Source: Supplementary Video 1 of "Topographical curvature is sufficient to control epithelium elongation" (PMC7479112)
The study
The authors grow colonies of MDCK cells (dog kidney epithelial line) on fibronectin-coated silicone (PDMS) surfaces with parallel grooves and ridges. Five surfaces (Topo I to V) share a 100 µm period and 10 µm depth but differ in how sharply the ridge/groove junctions curve; a flat surface is the control.

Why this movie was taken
It follows one live colony on Topo I, the most sharply curved surface (smallest convex radius about 2 µm), to look at growth over time. The colony was seeded in a small well, which was then removed. Grooves and ridges run vertically in the frame. Cells are loaded with CellTracker Red CMPTX, a dye (magenta). Confocal z-stacks are shown as a single view. Tracking of cell trajectories is overlaid as dots and lines; a colour bar labelled Time is at bottom right. Frames are 20 min apart; the printed clock runs from 0 to about 26 h (the legend says 24 h). Scale bar 400 µm.

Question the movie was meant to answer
How do the colony's size, outline and edges, and the paths of its cells, behave over time on this surface?

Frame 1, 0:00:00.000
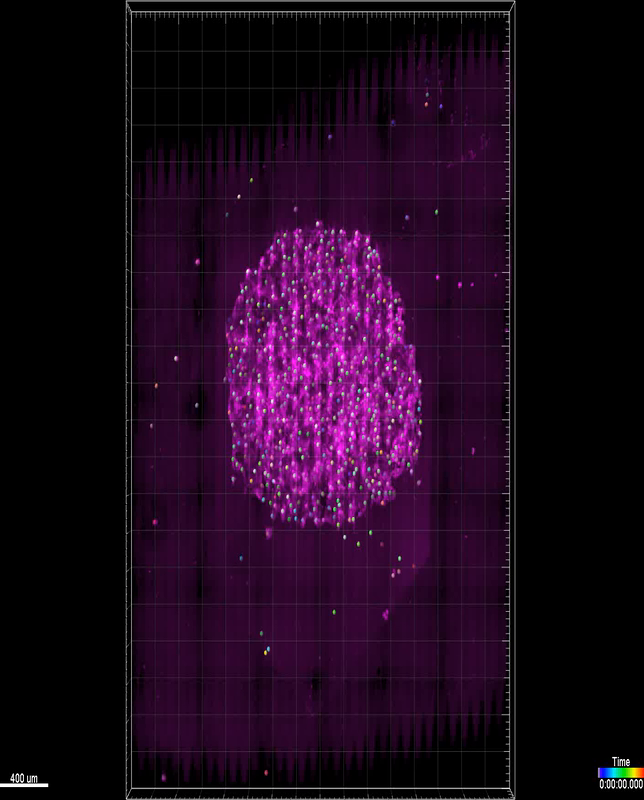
MDCK cells form a cohesive epithelial sheet: E-cadherin junctions, coupled to actomyosin, bind neighbours together, while integrins grip the fibronectin coating. In such sheets, removing a confining wall frees the border cells to extend lamellipodia into open space and pull on the cells behind, while division adds cells; expansion reflects the balance of traction, cell-cell tension and proliferation. Here every 100 µm period also presents sharp ridge shoulders, with radii down to about 2 µm, smaller than a cell. A cell crossing one must bend its body and its actin cables, whereas a cell moving along a groove need not. The experiment therefore asks whether the sheet advances equally in both directions.

At time zero the colony is a compact, continuous and nearly round sheet, about 1.7 mm both across and along the grooves, so it covers about 16 periods. It only looks oval because the picture is stretched about 1.56-fold along the grooves. The well thus gave the cells no long axis, and any elongation that develops can be read as directional expansion. CellTracker fills the cells and is brighter in bands parallel to the grooves and spaced like them, probably because cells are denser or deeper there. The border is mostly even, with only shallow steps on the flanks and small bumps at the ends. Tracks are still single points, so no movement is recorded; scattered spots outside are probably stray cells or debris.

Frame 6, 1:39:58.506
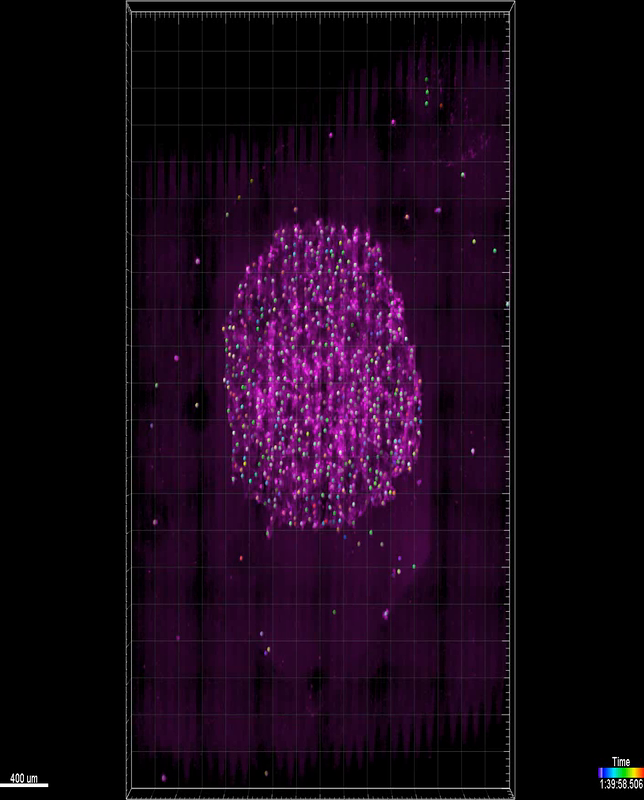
The colony is only beginning to expand, and what little it gains lies along the grooves. Cells at its two ends have moved out by at most a few tens of µm in 100 minutes, in narrow tips about a groove period apart, while the flanks have barely moved and keep their steps. This hints that border cells extend more readily along the grooves than over the sharp shoulders, but the difference is too small to settle it. A slow start is common in epithelia freed from a barrier, where edge cells must first polarise and build new adhesions before their pull reaches the cells behind. CellTracker looks slightly dimmer inside, which could mean flattening cells or bleaching.

Several isolated spots beside the colony travelled hundreds of µm lengthwise, far faster than MDCK cells crawl. They are probably loose cells or debris carried by the medium, so their paths say nothing about migration.

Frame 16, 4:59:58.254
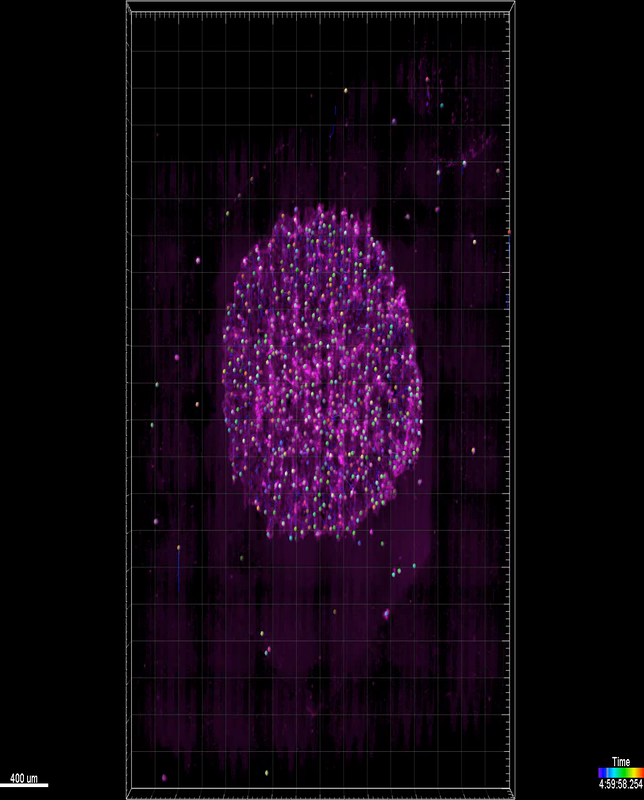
The colony now expands clearly along one axis. Both ends have pushed out along the grooves, one by about 75 to 90 µm and the other by about 45 to 65 µm, while the whole width has grown by only about 35 to 65 µm, mostly on one flank. The fronts thus advance at roughly 14 to 27 µm per hour, so the slow start is ending and the earlier hint of a directional bias is better supported. Round MDCK sheets on flat surfaces also ramp up over about 8 h, to near 30 µm per hour [PMC7498264], so nothing here is unusually fast yet. The faster end stays toothed at about the groove spacing, so its border cells probably lead lane by lane. At the opposite end, the sheet has drawn level with a bright cell or clump that sat just outside the border at time zero; that forward point was not a lane leading the rest.

The flank cells remain attached but gain less ground, probably because crossing a sharp shoulder means bending the cell and its actin. Division could supply some of the added area, but it alone would not explain this direction. CellTracker has dimmed along with the background, favouring bleaching or imaging over cell flattening.

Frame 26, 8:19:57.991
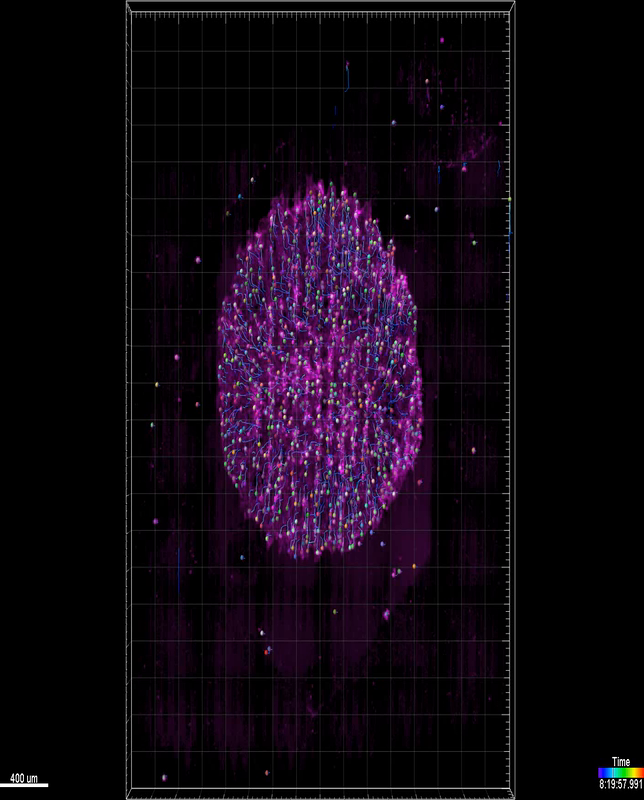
The sheet is now flowing outward as a connected tissue, mostly along the grooves. Over 3 h 20 min its two ends advanced about 120 and 100 µm, roughly 30 to 38 µm per hour, so both fronts have sped up, while the whole colony widened by only about 50 µm, mostly on one flank. It is now about 1.2 times as long as wide.

The tracks show that this movement reaches many cell rows behind the edge: near both ends they run mainly lengthwise and point away from a middle region where they are shorter and more tangled. That pattern fits border cells pulling on followers through E-cadherin junctions, though pressure from the crowded centre could also push cells outward. The faster end keeps its teeth.

A sideways kink in tracks all over the field is not migration: the whole image, stuck debris included, jumped about 25 µm for one frame at 5 h 20 min. Apart from that kink, cells on the faster-widening flank still drift outward across the ridges. The shoulders therefore probably slow crossing rather than forbid it, perhaps with neighbours helping cells over. Division cannot be scored here.

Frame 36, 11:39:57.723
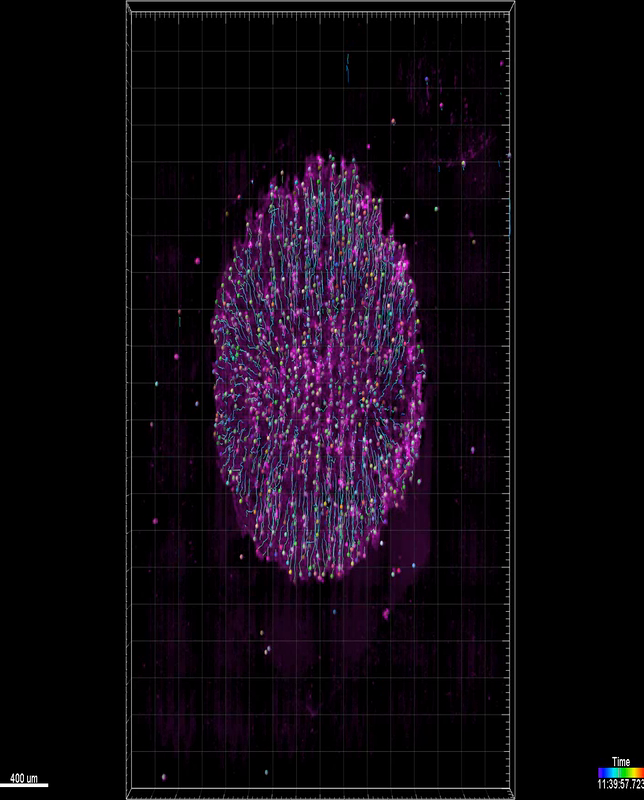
The epithelium is now in steady, anisotropic expansion, advancing fastest along the grooves. The leading end gained about 140 µm, roughly 42 µm per hour and slightly faster than before, while the opposite end nearly caught up at about 130 µm. Width grew by only about 40 to 65 µm, shared between both flanks, so the once-round colony is now about 1.3 times as long as wide.

Cell paths fan out from a middle region of short tracks: long and straight toward the ends, oblique at the shoulders of the outline, and in part sideways near mid-flank. Flank cells therefore do move across ridges, supporting slowed rather than blocked crossing. The toothed border now steps down both sides of the leading end, as if each lane's front cells advance semi-independently while junctions hold the sheet together.

Area rose by about 16%. If these cells double in about 16 to 20 h (one study of MDCK sheets modelled 16 h [PMC7498264]), division could supply most or all of that, so no extra cell spreading is required; divisions are not scored.

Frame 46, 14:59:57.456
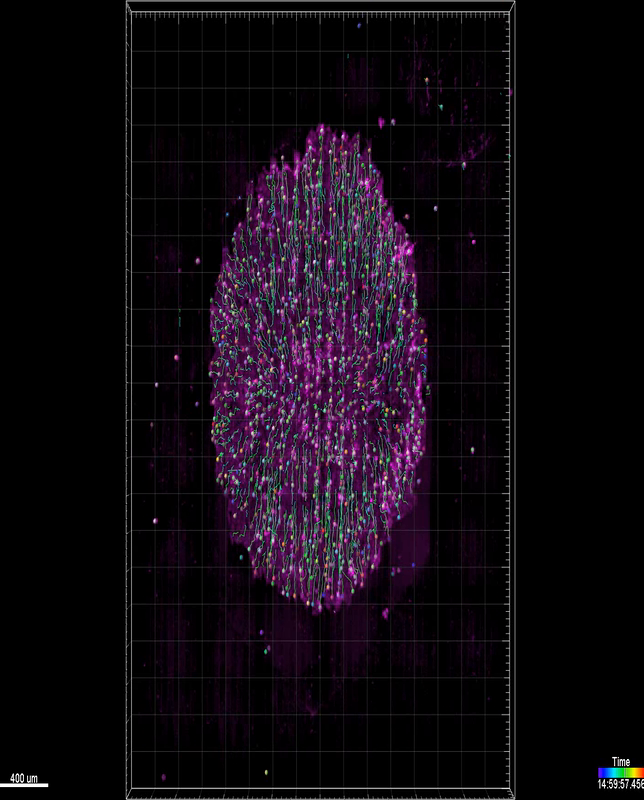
The epithelium is still lengthening at its fastest pace so far along the grooves, while advance across the ridges continues slowly. Both ends moved out by about 140 to 165 µm, roughly 42 to 50 µm per hour and about equal, whereas the whole colony widened by only about 35 to 55 µm, with both flanks contributing. It is now about 1.4 times as long as wide, compared with a round start.

The trailing end, previously blunt, now tapers to central lanes with steps on both sides, resembling the other end, though its teeth are less regular. Lane-by-lane leading thus probably operates at both fronts, perhaps because cells pull more strongly on lane neighbours ahead and behind than across a shoulder.

Cell paths still fan out from a tangled middle. On one flank many run sideways though the border gains little, so cells there may be packing in or turning lengthwise. Area rose about 15%, close to what an assumed 16 to 20 h doubling could supply; division remains unscored.

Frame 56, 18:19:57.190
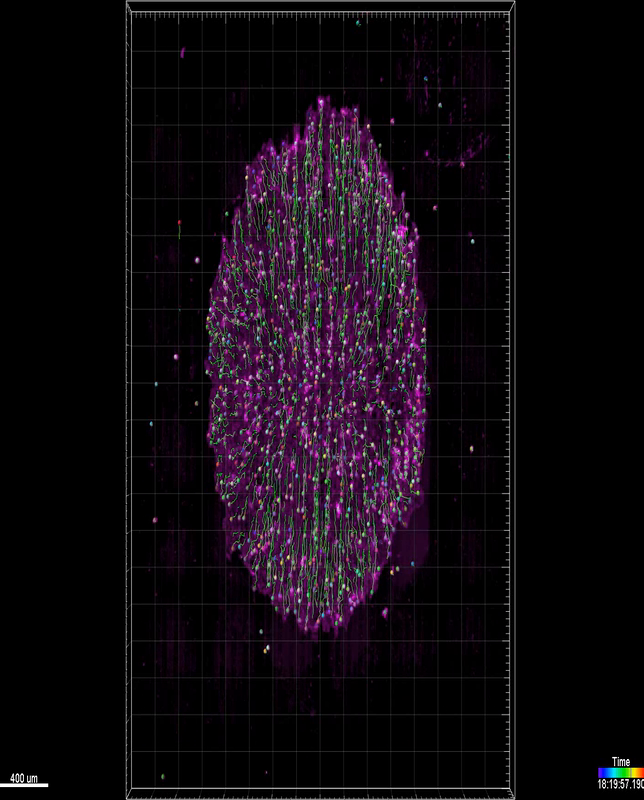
The epithelium keeps stretching along the grooves, with its two fronts slightly out of step. The original leading end gained about 145 µm, roughly 43 µm per hour and steady, while the opposite end gained about 130 µm, a little below its previous pace but evenly through the interval. A gap this small is within the uneven advance common in MDCK fronts. Width rose by only about 20 to 35 µm, essentially on one flank, so sideways spread is now slowing and the colony is nearly 1.6 times as long as wide.

At the leading end, one central lane keeps its tip while several lateral lanes move up at similar speed, broadening the end but preserving its steps. Each lane therefore seems to have its own active front, rather than one tip towing the whole sheet. Behind them, long parallel tracks still reach many rows inward, whereas mid-flank cells wander on short, tangled paths: they remain motile, but little of that motion becomes outward gain.

Area grew by roughly 12%, again compatible with the assumed doubling, though no divisions can be scored.

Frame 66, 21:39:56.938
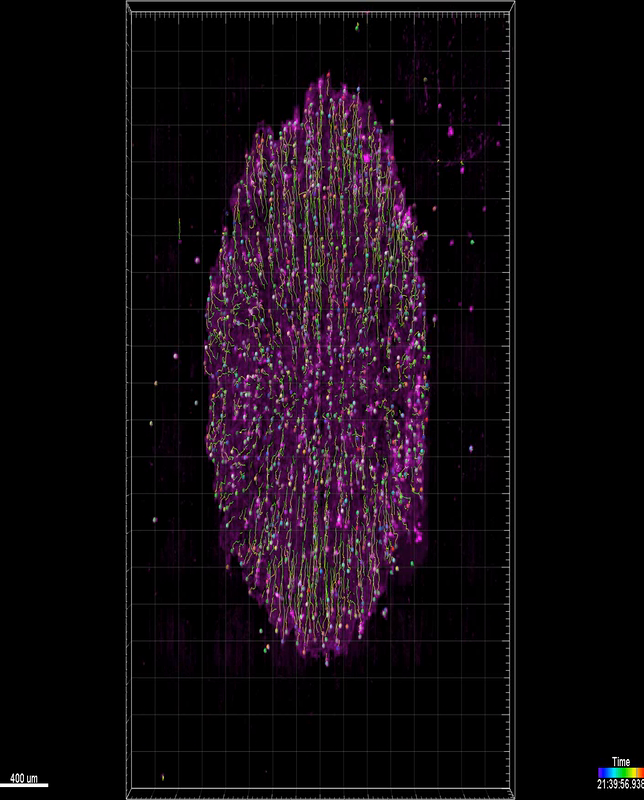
The epithelium keeps extending along the grooves, and the small lead between its fronts has reversed. The original leading end eased to about 34 µm per hour, while the opposite end held about 40 µm per hour, close to its previous pace. The modest imbalance probably reflects border cells extending, pulling and re-anchoring unevenly. At the opposite end, one tracked cell in a central lane has just moved a few tens of µm past the mean front.

Width changed by only about 25 to 40 µm, near what can be resolved, so sideways advance remains small and the colony is now nearly 1.7 times as long as wide. Lateral lanes near both ends still move forward, keeping a stepped border, while mid-flank cells wander on short, tangled paths with almost no net outward drift. The ridge shoulders thus may limit net outward gain more than motility itself.

Area rose by about 10%, which the assumed doubling could supply without further cell spreading, though divisions remain unscored.

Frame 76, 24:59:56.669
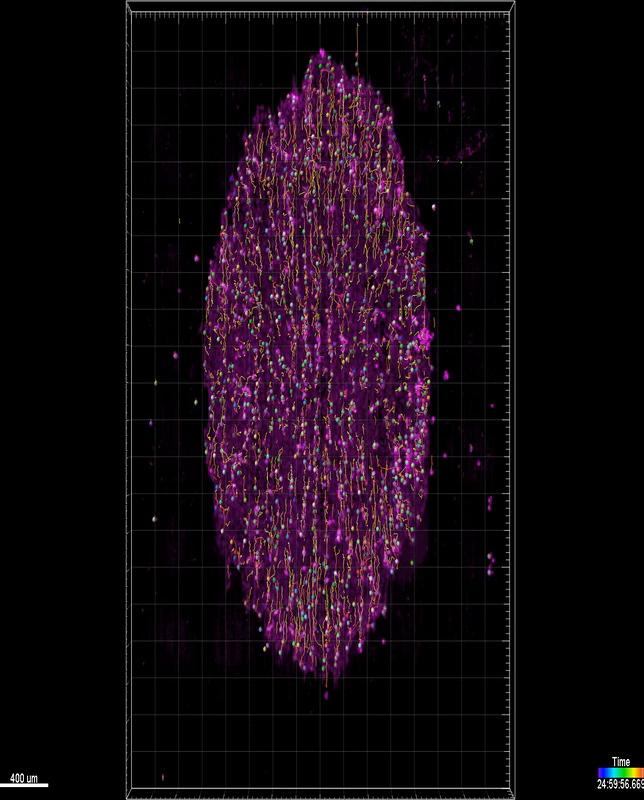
The epithelium is still lengthening along the grooves with little sideways gain. Its leading end advanced about 140 µm, roughly 42 µm per hour, and the opposite end about 80 to 105 µm, roughly 25 to 30 µm per hour, while width grew by about 40 µm, part of which may be a loose clump beside one flank. The colony is now nearly 1.8 times as long as wide.

At the original leading end, the central lanes gained slightly more than many lateral lanes, sharpening the tip. At the other end, the tracked cell ran ahead to about 100 µm beyond the mean front by 23 h, then almost stopped while the sheet closed up behind it. It may have loosened its junctions, though a thin link could go unseen. Bright clumps along one flank slid hundreds of µm lengthwise, too fast for crawling, and are probably loose aggregates. A one-frame lengthwise jump of the mid-colony image at 24 h put false kinks into tracks there.

Since the start, length has roughly doubled while width grew by less than a fifth. The area, a little over twofold, is within what division at the assumed rate could supply, though divisions remain unscored. That balance cannot tell whether the ridges only redirect expansion or also limit it.

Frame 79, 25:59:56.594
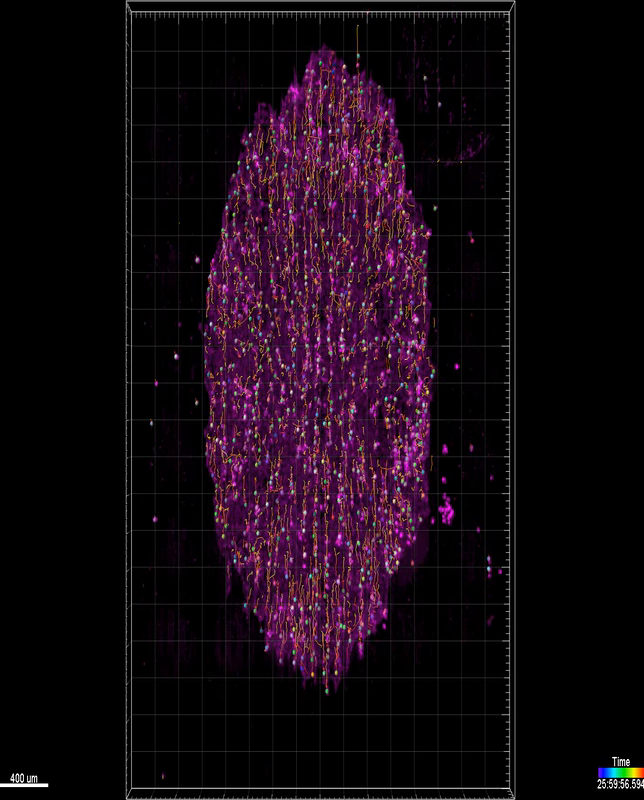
The epithelium is still lengthening along the grooves with no resolvable sideways gain. Both ends advanced by roughly 20 to 35 µm in the hour, the original leading end below its recent pace and the other close to it, but over too short a time to call a slowdown. Flank cells kept their short, tangled paths, so motility there still yields little outward progress, probably because crossing the shoulders costs cell bending.

At the end opposite the original leading one, the cells of the central lanes moved up to where the isolated cell sat, and a tracked cell now lies at the lane's tip. It is probably the same cell, since it had hardly moved for about 3 h; the sheet caught it, so its separation was temporary.

The large clump on one flank slid about 0.9 mm lengthwise and off the sheet without visibly disturbing the border, supporting a loose aggregate rather than a crawling group.

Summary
The MDCK sheet expanded mainly along the grooves. Its border cells probably crawl on fibronectin and pull followers through E-cadherin junctions, though pressure from the crowded middle and division may contribute. Growth began slowly, with at most a few tens of µm at either end by 1 h 40 min and a clear lengthwise bias by 5 h. Both fronts sped up to about 40–50 µm per hour between 8 and 18 h, then ran at about 25–45 µm per hour to 25 h. Round MDCK sheets on flat surfaces settle near 30 µm per hour after an early overshoot [PMC7498264], so these ends look somewhat fast and the flanks, averaging about 3–8 µm per hour, slow; that is a comparison across laboratories. Tracks show rows deep behind both ends moving with the fronts. Some flank cells moved across ridges, so the shoulders probably slow crossing rather than forbid it. Area rose about 2.4-fold, which an assumed 16–20 h doubling could supply, but no divisions could be scored.

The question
The movie clearly describes this colony, once the lengthwise stretch of the picture is allowed for. A round sheet about 1.7 mm across became a tapered oval about 3.5 mm long and 2.0 mm wide, so its ratio went from 1.0 to about 1.8 (0, 15 and 26 h). The ends became stepped and toothed, while the flanks stayed comparatively even (15, 21 h 40 min and 26 h). Cell paths were long, straight and lengthwise toward the ends, but short, tangled or sideways in the middle and at mid-flank (15 h). Because the colony started round, the anisotropy developed during growth rather than being inherited from the well. The movie only partly answers why: without the flat or gentler surfaces it cannot separate sharp curvature from groove depth. The companion actin reconstructions fit a role for curvature: on Topo I thick stress fibres run along the sharp ridges without crossing them, whereas on the gentlest surface transverse fibres cross the convex regions.

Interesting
Border cells seem to lead lane by lane, with steps at about the groove spacing, clear at the original leading end and less regular at the other (11 h 40 min to 26 h). Each lane may have its own leader cells, loosely coupled across shoulders. I am moderately sure; imaging actin and E-cadherin at the fronts, and ablating one lane's tip, would test it.

Flank cells may reorient. On the flank that widened most, cells drift outward across ridges early, but that drift fades by about 18–22 h and their paths become slightly more lengthwise. Stalled cells may be turning along the grooves or being drawn by the advancing ends. My confidence is low: the change is small, and image jumps at 5 h 20 min and 24 h put false kinks into the tracks. Nuclear labelling with drift correction would test it.

One flank gained only about 80–110 µm, against roughly 110–200 µm on the other, and settled along the straight edge of a faint patch already present at time zero, perhaps residue or a footprint of the well. Altered coating could contribute to the stall there. My confidence is low; labelled fibronectin, or shifting the well relative to the grooves, would separate coating from topography.

